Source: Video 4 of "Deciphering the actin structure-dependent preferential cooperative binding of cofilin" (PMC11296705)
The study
The authors use high-speed atomic force microscopy (HS-AFM) on purified proteins, plus analysis of published structures, to study how the actin helix relates to cofilin binding. An actin filament is two twisted strands; the distance between successive crossovers is the half helical pitch.

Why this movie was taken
It looks at filaments that are partly cofilin-bound (cofilactin) and partly bare. Rabbit skeletal actin and human cofilin 1 were mixed in solution at 10:1, then strongly immobilized on a positively charged lipid membrane (DPPC/DPTAP 50/50) and imaged in buffer with 0.5 mM ATP. There is no fluorescent label: the image is surface topography, brighter meaning taller, and cofilin-bound stretches are recognised partly by greater height. Left panel: AFM image, labelled "Hybrid cofilactin/bare actin filaments". Right panel, "Filtered": the same field after a Laplacian of Gaussian filter that enhances individual actin subunits. Filament ends are not labelled. Imaged at 2 frames per second, played at 5; printed clock 0.0 to 12.0 s. Scale bars 25 nm.

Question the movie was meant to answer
What are the half helical pitch, subunit number and subunit spacing in bare actin on either side of a cofilin cluster, and do they vary over time?

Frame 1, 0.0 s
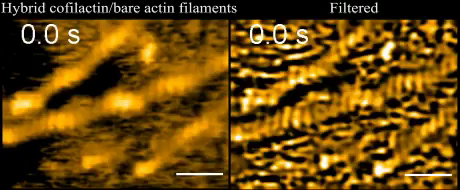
Each actin filament here is two strands of subunits wound around each other, and it rises toward the AFM tip wherever the strands cross over. In bare actin the crossovers are known to lie about 36 nm apart, with subunits about 5.5 nm apart along each strand. Cofilin binds between neighbouring subunits along a strand, preferring ADP-actin, and binds cooperatively. The resulting clusters overtwist the helix, shortening the half pitch to roughly 27 nm, and promote severing, which helps cells recycle actin. With one cofilin per ten actins, most of each filament should stay bare. The experiment asks whether a cluster also changes the twist of its bare neighbours, and whether that twist fluctuates.

At the start, three filaments are visible on the positively charged lipid, which binds their negative surface. Along the middle filament, one crossover stands taller than those on either side, so it probably carries a cofilin cluster flanked by bare actin. The upper filament ends in a similarly tall peak, and the lower one ends in a crossover slightly taller than its neighbour; these may be cofilin-bound too. Height alone cannot prove occupancy. The tall crossover on the middle filament lies about 35 nm from one neighbour, close to bare actin, and about 30 nm from the other; one image cannot show whether that difference is real. The filter resolves cross-stripes at the lower peaks, probably individual subunits, but polarity remains unknown.

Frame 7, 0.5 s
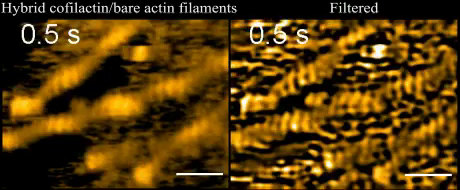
The filaments hold their arrangement over this half second: no break appears in any of them, and the tall crossover on the middle filament keeps its place and remains taller than its neighbours. That persistence suits a bound cofilin cluster better than a molecule briefly touching the filament, although two time points cannot rule out lasting adsorbed material.

The actin subunits now stand out along more of the assembly. Stripes roughly 5–6 nm apart, close to the known spacing along one strand, appear on the bare-looking crossovers, and slightly wider-spaced ones cross the tall peak, where they were less distinct before. The new clarity probably reflects better tracking by the tip rather than a structural change. The crossovers flanking the tall peak lie about 35 nm away on one side and 30 nm on the other, as before. The helix is therefore uneven around the probable cluster, but no change in twist can be claimed.

A small particle beside the upper filament shifts a few nanometres, so it is probably loosely held protein.

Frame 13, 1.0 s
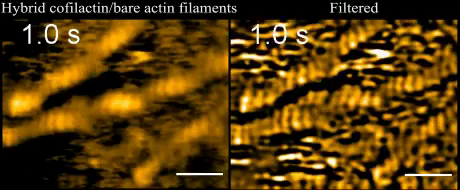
The actin filaments keep their bound and bare pattern, and none of the well-resolved ones breaks. The tall crossover on the middle filament has now held its place and extra height through every time point so far, which still fits a stable cofilin cluster. Beside it, the neighbouring bare-looking crossover shows four or five stripes spaced about 5–6 nm apart, as expected for successive subunits along one strand. Subunit spacing therefore looks unaltered there, within reading error.

The tall peak lies about 35 nm from one neighbouring crossover and about 29–30 nm from the other, the same as half a second ago. A cluster overtwisting the bare actin on one side would produce such asymmetry, and its repetition makes a single misplaced peak less likely, but the peaks are broad.

Below, a rounded lump loses most of its height and a faint arc appears nearly 30 nm away, against the lower filament. Weakly held protein probably detached, swung round or was displaced by the tip. The small particle beside the upper filament is now only a streak, supporting loose attachment.

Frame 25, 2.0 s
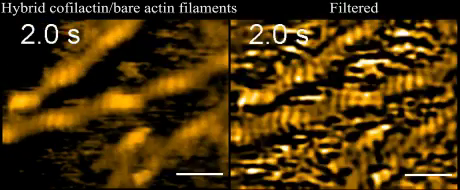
The tall crossover on the middle filament keeps its place and extra height for another second, as a stably bound cofilin cluster should. It lies about 36 nm from one neighbouring crossover and about 30 nm from the other. That unevenness now spans every time point, so it is unlikely to be a misreading. It would fit overtwisting of the bare actin on only one side of the cluster, the longer side being close to normal actin. The shorter-side neighbour shows clear subunits about 5–6 nm apart, so the tightening there probably reflects fewer subunits per half turn rather than compressed ones. Stripes blur over the tall peak, probably through poorer tip tracking there.

The lower filament is less secure: its tall end crossover, still full at 1.5 s, is small and flattened at 2.0 s, as a loosely held or poorly traced end would be.

Nearby, a lump of similar height to the one lost at 1.0 s stands against the lower filament at 1.5 s, about 30 nm from the old site, and becomes a short oblique rod by 2.0 s. It may be the same loosely tethered protein swung to a new place, perhaps a short actin fragment, but its identity cannot be followed.

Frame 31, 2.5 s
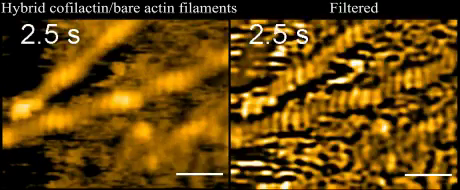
The lower filament has lost the tall crossover at its end. Already flattened at 2.0 s, the peak is absent at 2.5 s, leaving a low stub about 28 nm from the next crossover, where the tall end had lain about 35–37 nm away. If that end carried cofilin, severing near the cluster would fit; tip damage or a segment lifting off would look the same, and only continued absence would show lasting loss.

The middle filament holds its cofilin-decorated pattern, with the tall crossover between lower, bare-looking neighbours and no break. The tall peaks there and on the upper filament look higher, but the surrounding membrane rises too, so this is probably a baseline shift rather than more cofilin binding. Actin subunits are distinct again across the tall peak, in stripes about 6–7 nm apart, so the blur at 2.0 s was probably poor tip tracking. The flanking crossovers lie about 37 and 29 nm away, so the unevenness persists without a resolvable change, still fitting one-sided overtwisting.

Beside the lower filament, the oblique rod has become a round lump at nearly the same place. This favours loosely tethered protein that wobbles or is pushed by the tip, and weakens my suggestion of a short actin fragment.

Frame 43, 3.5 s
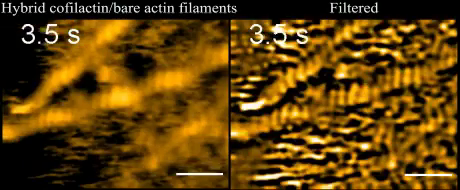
The cofilin-decorated crossover on the middle filament keeps its place between lower, bare-looking neighbours through 3.5 s, with subunit stripes about 6–7 nm apart across it and 5–6 nm on its neighbours. Its height has fallen back from 2.5 s, supporting a baseline shift then rather than added cofilin. The flanking crossovers lie about 36–37 and 29 nm away, so the shorter side persists, with no resolvable twist change.

The upper filament's tall peak behaves differently: it is intact at 3.0 s, but by 3.5 s it is reduced to a thin, low streak. Cofilin loss is possible, but abrupt flattening along the scan lines points more to poor tip tracking or local displacement of the filament. Its return would argue against lasting dissociation or severing. The lower filament's tall end stays absent, with only the low stub beyond its crossover, so its loss looks less like a passing lapse in tracking.

The round lump beside the lower filament, present at 3.0 s, is gone at 3.5 s, while raised material lies between the upper and middle filaments. Both suggest weakly held protein moving, though nothing shows it is the same molecule.

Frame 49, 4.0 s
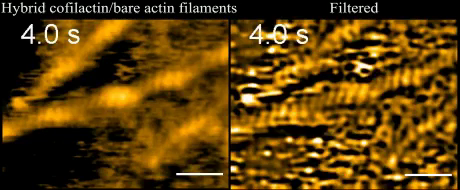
The middle filament remains one continuous helix through its cofilin-bound stretch. Actin subunits now form an almost unbroken row of stripes from the bare-looking crossover on the longer side into the tall peak, including the trough between them, where they were patchy before. That better tracking shows no gap at the probable cluster boundary, though its exact position is unknown. The stripes are about 5–6 nm apart on the bare side and about 6–7 nm on the tall peak. Bound cofilin or the rounded surface under the tip could widen them, so this need not mean stretched actin. The flanking crossovers still lie about 36–37 and 30 nm away, so no twist change is resolvable. The shorter side should hold about one fewer subunit per strand.

On the upper filament, the thin streak becomes a small irregular lump, and the connection to the adjoining filament looks weak. This is only partial recovery: poor tracking or local displacement remains likely, but cofilin loss or damage cannot be excluded.

The raised material between the two filaments has largely gone, which supports weakly held protein rather than a stable bridge.

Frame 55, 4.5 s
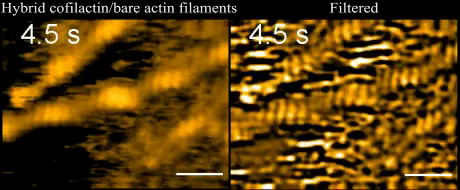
The middle filament keeps its cofilin-bound pattern and its twist, within reading error. The tall crossover holds its place, with neighbours about 35–36 and 30 nm away, so the shorter side has persisted and neither half pitch has measurably changed. Actin subunits are crisp at all three crossovers, as stripes roughly 5–6 nm apart on the bare-looking neighbours and slightly wider on the tall peak. They have faded in the trough on the longer side, where the row was almost unbroken at 4.0 s. Subunits cannot plausibly have left and kept the filament continuous, so this loss probably reflects poorer tip access where the strands lie lower.

The upper filament is recovering further. The lump at its former tall peak is broader and joins the adjoining filament more fully, and a few subunit stripes reappear at the next crossover. This favours temporary displacement or poor tracking over lasting severing. However, the peak remains smaller and irregular, so partial cofilin loss or local damage is still possible.

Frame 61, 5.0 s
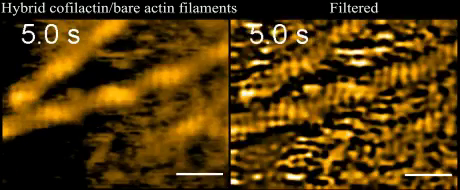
The middle filament stays continuous and its helix is unchanged within reading error: the neighbouring crossovers lie about 35 and 30 nm from the probable cofilin-bound one. The long and short sides have therefore kept their order, with no resolvable fluctuation in twist.

The tall crossover now stands less far above its neighbours, and its subunit stripes survive mainly on the longer side, smearing together toward the shorter side. Some cofilin could have left, but unchanged crossover spacing gives no sign that the helix relaxed. Uneven tip tracking is more likely, since the shorter-side neighbour still shows clear stripes about 5–6 nm apart. Recovery of height would support that.

The upper filament's disturbed peak is now rounder and joins the next crossover smoothly. This further favours temporary displacement or poor tracking over severing, and makes lasting cofilin loss less likely, although AFM cannot show whether the same cofilin molecules remain bound. On the lower filament, the low stub left beyond the last crossover sinks almost to membrane level. Its end has probably receded further or become too loosely held to trace.

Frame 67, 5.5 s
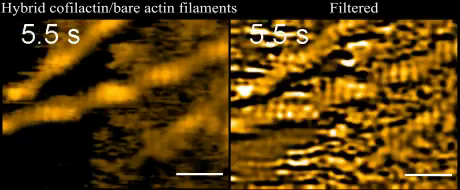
The middle filament still holds its helix and its probable cofilin cluster. Its tall crossover again stands clearly above the shorter-side neighbour, and the subunit stripes, smeared there at 5.0 s, extend across more of it, about 6–7 nm apart. This supports poor tracking rather than cofilin loss. The flanking crossovers lie about 34 and 29 nm away. The longer-side value is slightly smaller, but that crossover has become a broad plateau with an abrupt edge where a scan-line jump crosses the filament, so its centre is uncertain and no twist change can be claimed. Spots in two rows appear there; they might be both strands or parts of single subunits, though filtering can also break stripes into spots.

The upper filament's peak is somewhat flatter along the scan lines again, and stripes at its next crossover fade. Its recovery was therefore unsteady, which fits a weakly held or poorly tracked segment better than cofilin repeatedly leaving and rebinding. The filament remains continuous, with no sign of severing.

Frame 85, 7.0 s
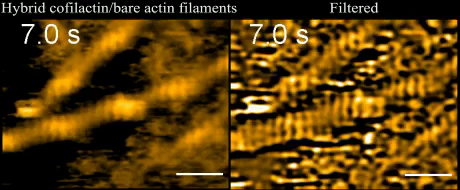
The middle filament keeps its probable cofilin cluster and stays continuous while the whole assembly shifts about 10 nm between 6.5 and 7.0 s, as stage drift or re-centring would do. The crossovers keep their places along the filament: the longer half pitch reads about 36–37 nm at 6.0, 6.5 and 7.0 s, and the shorter side about 28–30 nm. Neither side relaxes or tightens measurably, so the suspected one-sided overtwisting persists.

By 7.0 s, actin subunits form a nearly unbroken row from beyond the longer-side crossover into the tall peak, about 5–6 nm apart on the bare side and slightly wider on the peak. Regular stripes through the trough again support poor tracking, not subunit loss, when they faded.

The upper filament is unstable. Its disturbed peak is rounded and joined at 6.0 s; at 6.5 s the next crossover is cut by a scan-line streak; and at 7.0 s the end peak is flattened, with only a faint neck to that crossover. The peak lies about 26–28 nm from the crossover, shorter than bare actin, which supports cofilin or overtwisting there. Displacement or poor tracking remains likelier, although local damage or severing is now harder to dismiss.

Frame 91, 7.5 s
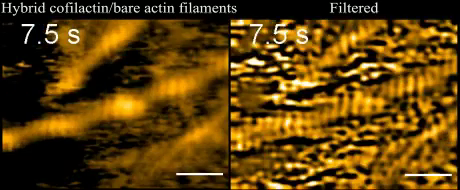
The upper filament has probably lost its end segment. Its disturbed, probably cofilin-bound peak, joined only by a faint neck at 7.0 s, is missing at 7.5 s, and the filament now stops raggedly at the next crossover. A low, curved strip lies between this end and the middle filament, perhaps a displaced remnant. Severing is now a serious possibility, so my earlier preference for displacement or poor tracking needs weakening. In other studies cofilin-driven breaks cluster near boundaries with bare actin, which suits this site. However, the peak also collapsed at 3.5 s and came back, and the tip could have pushed or broken a weakly held segment. Only continued absence would support lasting loss.

The middle filament stays intact, and its tall crossover persists. Its neighbours lie about 37 and 28 nm away, so the long and short sides hold without a resolvable twist change. On the shorter side, actin subunits form a crisp row about 5 nm apart.

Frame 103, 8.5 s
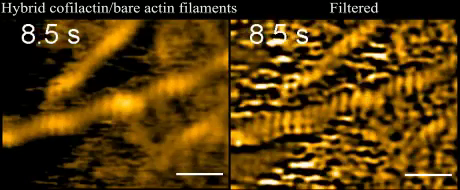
The upper filament now looks shortened rather than briefly untracked. Its probable cofilin-bound end peak is absent at 8.0 and 8.5 s as well, whereas after the 3.5 s collapse some material was back within half a second. The remaining actin first tapers and then ends in a compact knob at 8.5 s, probably its last crossover, about 35 nm from the next crest. The low strip beyond it has largely gone, so the lost piece probably drifted or was swept away. Cofilin-driven severing fits, but breakage by the tip would look the same.

The middle filament keeps its tall crossover, with neighbours about 38 and 29–30 nm away. The longer half pitch reads 2–3 nm above its value in the first second, while the shorter side has not moved. That is less than one subunit per strand and within the 3 nm error estimated for single half pitches in earlier HS-AFM work (PMC4337605), so a real loosening of twist cannot be claimed. Actin subunits remain about 5–6 nm apart at the longer-side crossover, again suggesting that the unequal half pitches reflect subunit number, not spacing.

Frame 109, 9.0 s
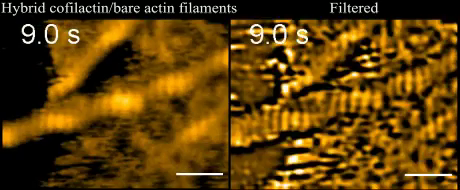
The middle filament keeps its probable cofilin cluster and its uneven helix. Its tall crossover stays put, with neighbours about 37 and 29 nm away, so neither half pitch shows a resolvable twist change. Actin subunits are better resolved: stripes about 5–6 nm apart run through the longer-side crossover and form a crisp group at the shorter-side neighbour, while those across much of the tall peak are about 6–7 nm apart. Similar spacing on the two bare-looking sides again suggests that the shorter half pitch contains fewer subunits, rather than compressed ones.

The upper filament's lost end peak has not returned, which strengthens lasting shortening but still cannot separate cofilin-driven severing from breakage by the tip. Its remaining end stays in place, so the filament shows no further clear shortening, although its subunit stripes are poorly resolved. Low material now fills part of the gap between this end and the middle filament. It could be adsorbed protein, but the nearby membrane also reads higher, so it is not evidence of a returning fragment.

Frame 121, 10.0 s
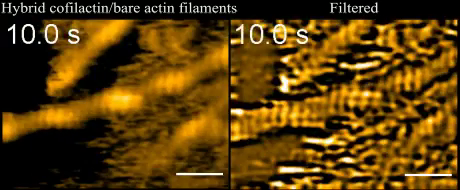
The middle filament stays continuous, with its probable cofilin cluster in place and its helix still uneven. The tall crossover lies about 36 nm from one neighbour and 29–30 nm from the other, both within error of the last readings, so no twist change is resolvable. Actin subunits remain roughly 5–6 nm apart on the bare-looking crossovers. Their stripes blur in the longer-side trough at 9.5 s, then partly return as fainter lines by 10.0 s, again pointing to variable tip tracking rather than a loss of order.

The upper filament has not regained its lost end peak or visibly shortened further. Its tapered end becomes blunt and rounded by 10.0 s, probably because its last crossover is traced more fully; regrowth is unlikely, since the end has not extended. The low material between it and the middle filament has gone as the nearby surface reads lower, which supports a baseline shift or loose protein rather than a reattached fragment. Lasting shortening is therefore more secure, but its cause remains open.

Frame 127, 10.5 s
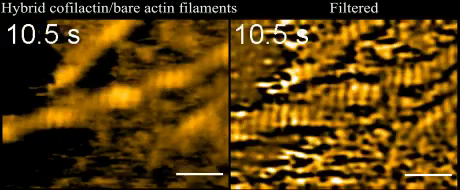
The middle filament holds its probable cofilin cluster and uneven helix for another half second. The tall crossover lies about 36–37 nm from one neighbour and 29 nm from the other, so neither half pitch has changed beyond reading error. Actin subunits become clearer across the tall peak: the two rows of spots at 10.0 s join into upright stripes about 6–7 nm apart, a little wider than the 5–6 nm at the shorter-side neighbour. Such rapid merging suggests that the spots came from uneven tracking or filtering, and weakens the similar reading at 5.5 s of both strands or parts of single subunits.

The upper filament's end changes from blunt to narrow and ragged, with short streaks along the scan lines just beyond it. Its last crossover stays in nearly the same place, so this is probably a loosely held end wobbling or being nudged by the tip, rather than clear subunit loss. Such looseness keeps tip breakage plausible alongside cofilin-driven severing.

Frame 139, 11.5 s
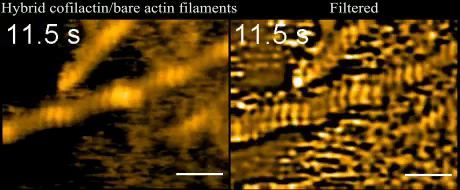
The middle filament stays continuous and keeps its uneven helix, with its probable cofilin cluster in place. The tall crossover lies about 37 nm from one neighbour and 29 nm from the other, unchanged within reading error. Actin subunits form crisp rows, about 5.5–6 nm apart at the longer-side crossover and 6–7 nm across the tall peak. The two bare-looking sides therefore probably still differ in subunit number. Stripes remain blurred in the trough between the longer-side crossover and the peak, where the strands lie lower.

The upper filament's end, thin and ragged at 11.0 s, becomes compact at 11.5 s without clear further shortening. This supports a loosely held end rather than subunit loss or regrowth.

The lower filament keeps its remaining crossover, which stands as far above the surrounding membrane at 11.5 s as at 11.0 s. The filament looks shorter and fainter because the whole area around it reads lower, so there is no sign of depolymerisation or detachment. Beyond that crossover, its end is too low to trace.

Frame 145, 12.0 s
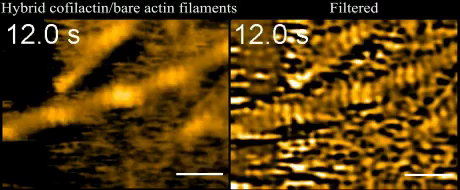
The middle filament finishes as it began, as one continuous helix with a tall, probably cofilin-bound crossover and an uneven twist around it. The neighbouring crossovers lie about 37 and 29 nm away. The long and short sides have kept their order for 12 s, with no fluctuation larger than reading error. Where actin subunits are resolved on the bare-looking sides, they remain about 5–6 nm apart, so the shorter half pitch probably holds one or two fewer subunits per strand. This fits overtwisting passed into bare actin on one side of the cluster. In earlier HS-AFM work that side faced the pointed end (PMC4337605), but polarity is not shown here.

The lower filament's remaining crossover is still in place and is traced along more of its length than at 11.5 s. Its tall end crossover, lost at 2.5 s, has not come back.

The upper filament's end narrows again without clear further shortening. Its lost peak never returned either, and cofilin-driven severing and tip breakage remain unseparated for both filaments.

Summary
Cofilin binds cooperatively between actin subunits, and other work shows that its clusters overtwist the helix and promote severing within or near them (PMC4337605). Here the middle filament stayed continuous from 0.0 to 12.0 s. It kept one tall crossover, probably a cofilin cluster, between lower, bare-looking crossovers. One neighbour lay about 36 nm away (mostly 34–39) and the other about 29.5 nm (28–31), and this order held in every image while height and subunit stripes varied, mostly with tip tracking and baseline. Subunit stripes were about 5–6 nm apart on the bare-looking sides and about 6–7 nm across the tall peak.

The other two filaments were less stable, and each lost a tall end crossover. The lower filament's flattened at 2.0 s and was gone by 2.5 s; the stub it left sank to membrane level by 5.0 s. The upper filament's flattened at 3.5 s, recovered by 5.0–6.0 s, flattened again at 7.0 s and was missing from 7.5 s. Neither returned, so both filaments probably shortened, through cofilin-driven severing or tip breakage. Lumps beside the lower filament moved and vanished, as loosely attached protein would.

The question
The movie answers partly. The half pitches beside the probable cluster are unequal, about 36 and 29.5 nm; the first matches bare actin (36.8 nm in PMC4337605). Stripe spacing is similar on both sides, implying roughly six to seven subunits per strand on the long side and five on the short side. This fits one-sided overtwisting of bare actin. However, each distance is measured from the cluster itself, so it may include cofilactin. The shorter side scattered by under 1 nm. The longer side read about 35 nm in the first second and 38–39 nm at 8.0–8.5 s, then about 36–37 nm, which is within the 3 nm error estimated earlier (PMC4337605). Smaller fluctuations, and filament polarity, remain undetermined.

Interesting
First, two filaments lost tall end crossovers, while the tall crossover inside the middle filament survived. The upper one's lay only about 28 nm from its neighbour, with about 34 nm beyond, so it too was probably cofilin-bound; the lower one's lay about 36 nm away, so its occupancy is less certain. A mechanically weak cofilin boundary, or simply a loose end, might explain the losses. I am fairly sure of the shortening but unsure of its cause. Repeating the imaging at several tip forces, with cofilin-free filaments and a severing-deficient cofilin, would help.

Second, the stripe row crosses the middle filament's probable cluster boundary almost unbroken at 4.0 and 7.0 s, yet the stripes are about 1 nm wider apart on the tall peak. Bound cofilin contributing to the surface, or the tip and filter on a high rounded crest, could cause this without stretching actin. Confidence is moderate, because the unfiltered stripes there are weak. Cryo-electron tomography of boundaries, or HS-AFM with a polarity marker and cofilin label, could test it.

Third, the middle filament's tall crossover neither visibly grew nor disappeared in 12 s. Little free cofilin may remain, or tight attachment to the lipid may prevent the helix from retwisting. The second fits companion experiments in which cluster growth was suppressed on a less charged but still strongly binding membrane and normal on a loosely binding one. I am confident of the persistence, not the reason. Adding cofilin during imaging and varying the membrane charge would separate these explanations.

